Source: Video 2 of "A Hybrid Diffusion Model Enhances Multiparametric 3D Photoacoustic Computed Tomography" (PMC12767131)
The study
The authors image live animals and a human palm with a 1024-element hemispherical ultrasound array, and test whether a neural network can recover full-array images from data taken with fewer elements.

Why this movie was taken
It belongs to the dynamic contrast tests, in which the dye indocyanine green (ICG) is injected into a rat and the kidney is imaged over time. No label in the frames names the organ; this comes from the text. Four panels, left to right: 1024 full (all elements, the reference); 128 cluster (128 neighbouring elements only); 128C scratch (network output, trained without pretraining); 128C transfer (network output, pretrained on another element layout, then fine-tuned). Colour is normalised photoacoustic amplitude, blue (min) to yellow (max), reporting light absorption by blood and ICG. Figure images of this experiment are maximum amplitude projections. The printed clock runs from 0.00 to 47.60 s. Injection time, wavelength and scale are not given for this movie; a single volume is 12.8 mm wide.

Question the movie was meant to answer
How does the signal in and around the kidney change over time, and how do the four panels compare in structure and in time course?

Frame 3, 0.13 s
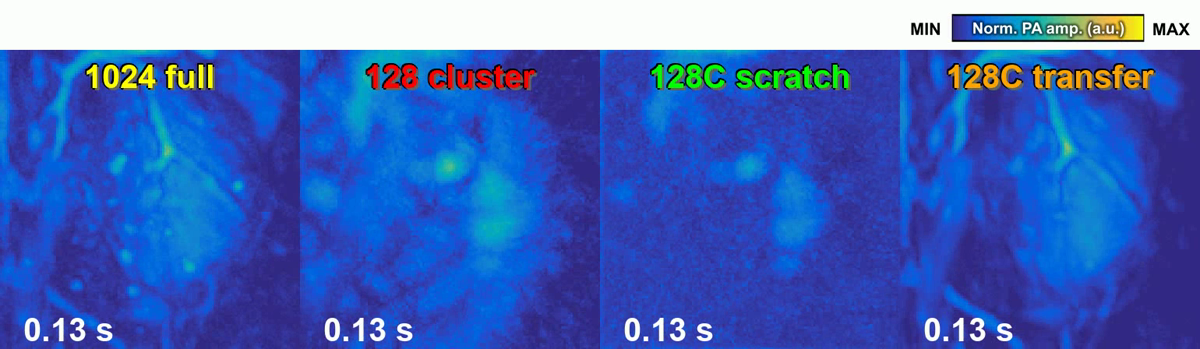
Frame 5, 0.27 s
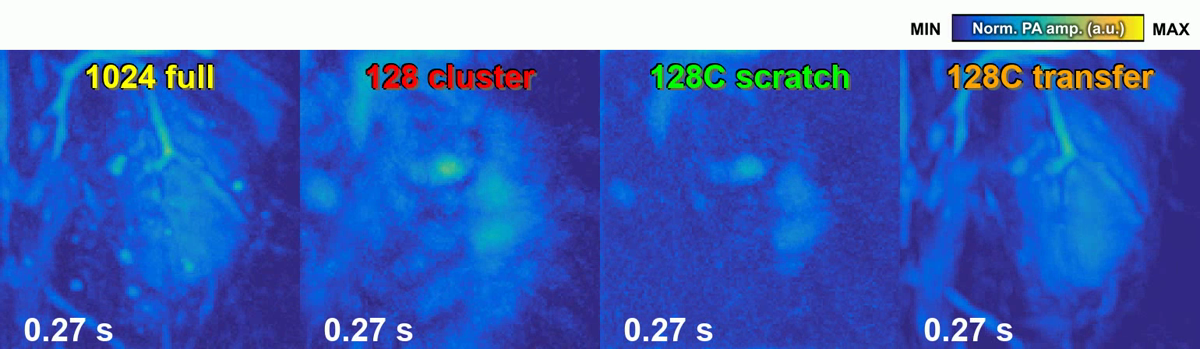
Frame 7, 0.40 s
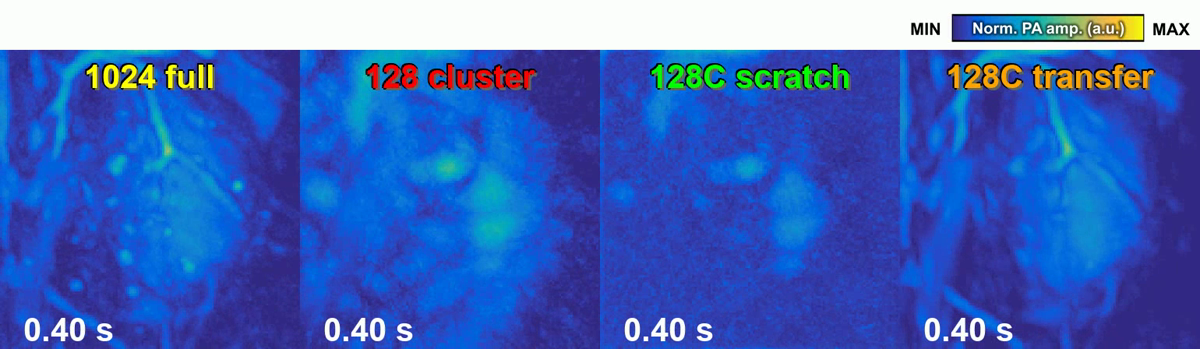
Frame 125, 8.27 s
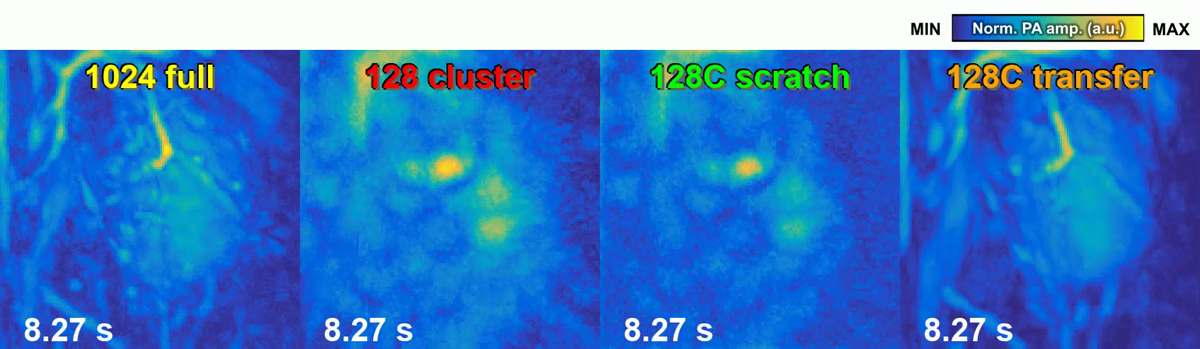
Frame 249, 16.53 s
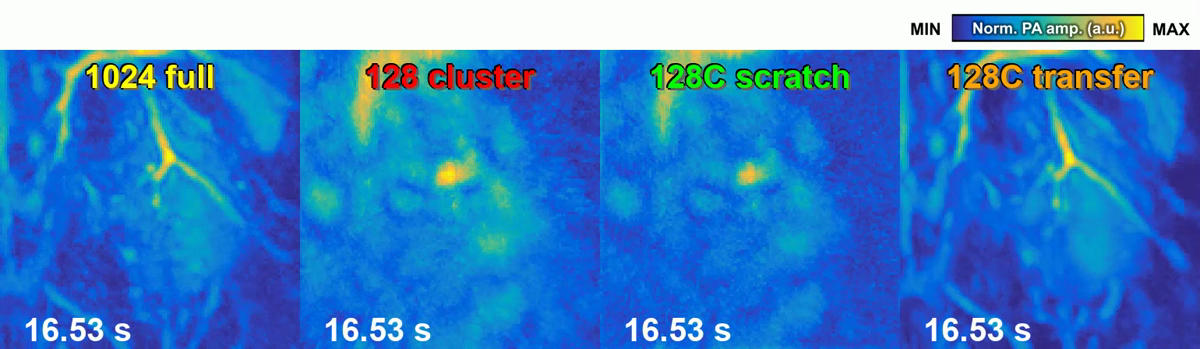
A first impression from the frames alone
The trunk fills before its long branch, which does not fit a simple vein collecting from that branch. Frames: at 8.13 to 8.27 s the trunk absorbs strongly while the long branch is weak; the branch is partly visible in the transfer output at 9.60 s and strong in both panels at 10.93 s. The notes favour a vein because renal tissue filled before the fork. Knowledge: dye in a vein moves from tributary to trunk, in an artery from trunk to branch. Inference: either the branch is a late tributary draining slower tissue and the trunk was fed by another, or flow runs outward and the fork is an artery of the body wall or a neighbouring organ. The lasting repositioning near 10.9 s confounds the strong step but not obviously the partial filling at 9.60 s.

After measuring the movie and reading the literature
A kidney-side vessel branch fills after its trunk
In one rat given a dye, the trunk and a short arm of a forked vessel beside the kidney brighten at about 8 seconds, while a long branch and a small nearby spot brighten later, by roughly one to two seconds, which probably reflects blood returning from slower tissue but could also be two vessels overlapping in a flat picture.

One rat received indocyanine green while a forked vessel beside its kidney was imaged. The first reader saw the trunk fill before a long branch and thought this did not fit a simple collecting vein. The order is visible; its meaning is less secure.

The evidence against comes first. The scene shifts by about 2 pixels between 9.47 and 9.60 s and again near 10.9 s, and the branch steps up at both. I therefore compared only frames in the original pose: how much of its late brightness had each part gained by 8.5-9.5 s, before the first shift? For the middle of the branch, clearly less than all in two of three reconstructions. For its root beside the fork, clearly less in only one of three, the full-array reference; the two network outputs lean the same way without reaching significance. The reconstructions are also one recording, because Video 5 shows the same animal and injection.

Other results hold better. The short lower-left arm, which the reader's account left out, is early in three of three reconstructions, and a small spot below it is late in three of three. In the reference, the branch and spot keep extra contrast in late frames at the original pose while the fork and short arm have faded. Fitted mid-rise times are about 8.0-8.4 s for short arm and trunk in the reference.

If the trunk fed the long branch, the branch root should fill with the trunk. In the reference it does not, and no wave travels outward along it. The natural reading is a collecting vessel whose short arm brings dye early and whose long branch and spot bring it late, so the sequence is compatible with a vein. This was one of the reader's two alternatives. I put it at about one half. The main rival is an early artery lying over a later vein in this flat projection; the short arm follows the kidney tissue by only 0.1-0.2 s, quick for venous return. Flow direction in the trunk could not be resolved. Vein identity, inward flow and the cause of the delay are inferred and untested; they need depth, oxygen saturation and other animals.

The paper plots kidney, liver and a different vessel and does not discuss the fork. The image of Fig. S10 could not be opened. Reading vessel roles from dye arrival is established, for example in brain surgery (PMC7416385). What remains is a small new instance, and a caution that brightness steps in this movie partly follow movement.

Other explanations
1. Overlap in the flat projection, an early artery (trunk, short arm) with a later vein (branch, spot): about 25%. For: 2.02 MHz array, maximum projection, arteries and veins run together, short arm follows tissue very quickly. Against: the junction looks continuous in several poses. Test needed: depth-resolved volumes, not available.
2. Outward flow, trunk to long branch, as one artery: about 10%. For: trunk first; root lag not significant in 2 of 3 reconstructions. Against: late root in the reference; no outward gradient.
3. Motion or out-of-plane pose alone: about 10%. For: both steps fall on shifts; only 2D matching was possible; 256C branch gain before the shift is not distinguishable from late gain. Against: in full, pose-matched branch contrast goes 0.151 to 0.238 and spot 0.124 to 0.225 while fork and short arm fall, 0.602 to 0.550 and 0.492 to 0.433 (17 late frames); 128C agrees, branch 0.201 to 0.271 (55 late frames).
4. Colour saturation or scaling: about 5%. For: 33% of the fork patch is clipped by 8.8 s. Against: branch and spot are not clipped, and the unclipped upper trunk is early.

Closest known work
Nearest opened: PMC7416385, ICG video-angiography in 17 brain arteriovenous malformations, using time to half-maximum to tell feeding arteries, draining veins and cortical vessels apart. Same: vessel role read from ICG arrival order. Differs: open surgery in human brain, fluorescence; here non-invasive photoacoustics, rat kidney, one animal.
PMC12767131 (opened): source paper, region curves only.
PMC6804938 (opened): optoacoustic ICG in a pregnant mouse, delay between maternal artery and placenta; not arms of one vessel.
PMC12627095 (opened): panoramic photoacoustic CT, arteries identified by heartbeat and pulse phase; no dye front at a kidney fork.
PMC5909364 (opened): photoacoustic ICG in mouse organs, peaks within about 30 s; no vessel arms.
PMC9839842 (opened): rat liver photoacoustic angiography; passages read give no arrival times.
PMC9953802 (abstract only): draining veins judged with ICG and FLOW 800.
Left as new: only the particular sequence at this fork in one rat.

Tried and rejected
Direction along short arm and trunk: a check fits to about 13 s suggested short arm before upper trunk in full, but fits limited to 9.5 s did not (rho 0.07); no claim made. 
The 9.6 s step taken alone: falls on a scene shift. 
Raw branch brightness: includes early kidney signal; in a check raw root intervals include 1 in all three reconstructions, so the flank correction matters. 
My earlier statement that the branch root lags by more than a second: narrowed, because the fitted lag is 0.7-1.7 s (raw) and significant by the pose-matched test in only 1 of 3 reconstructions. 
Video 5 as a repeat: same recording.

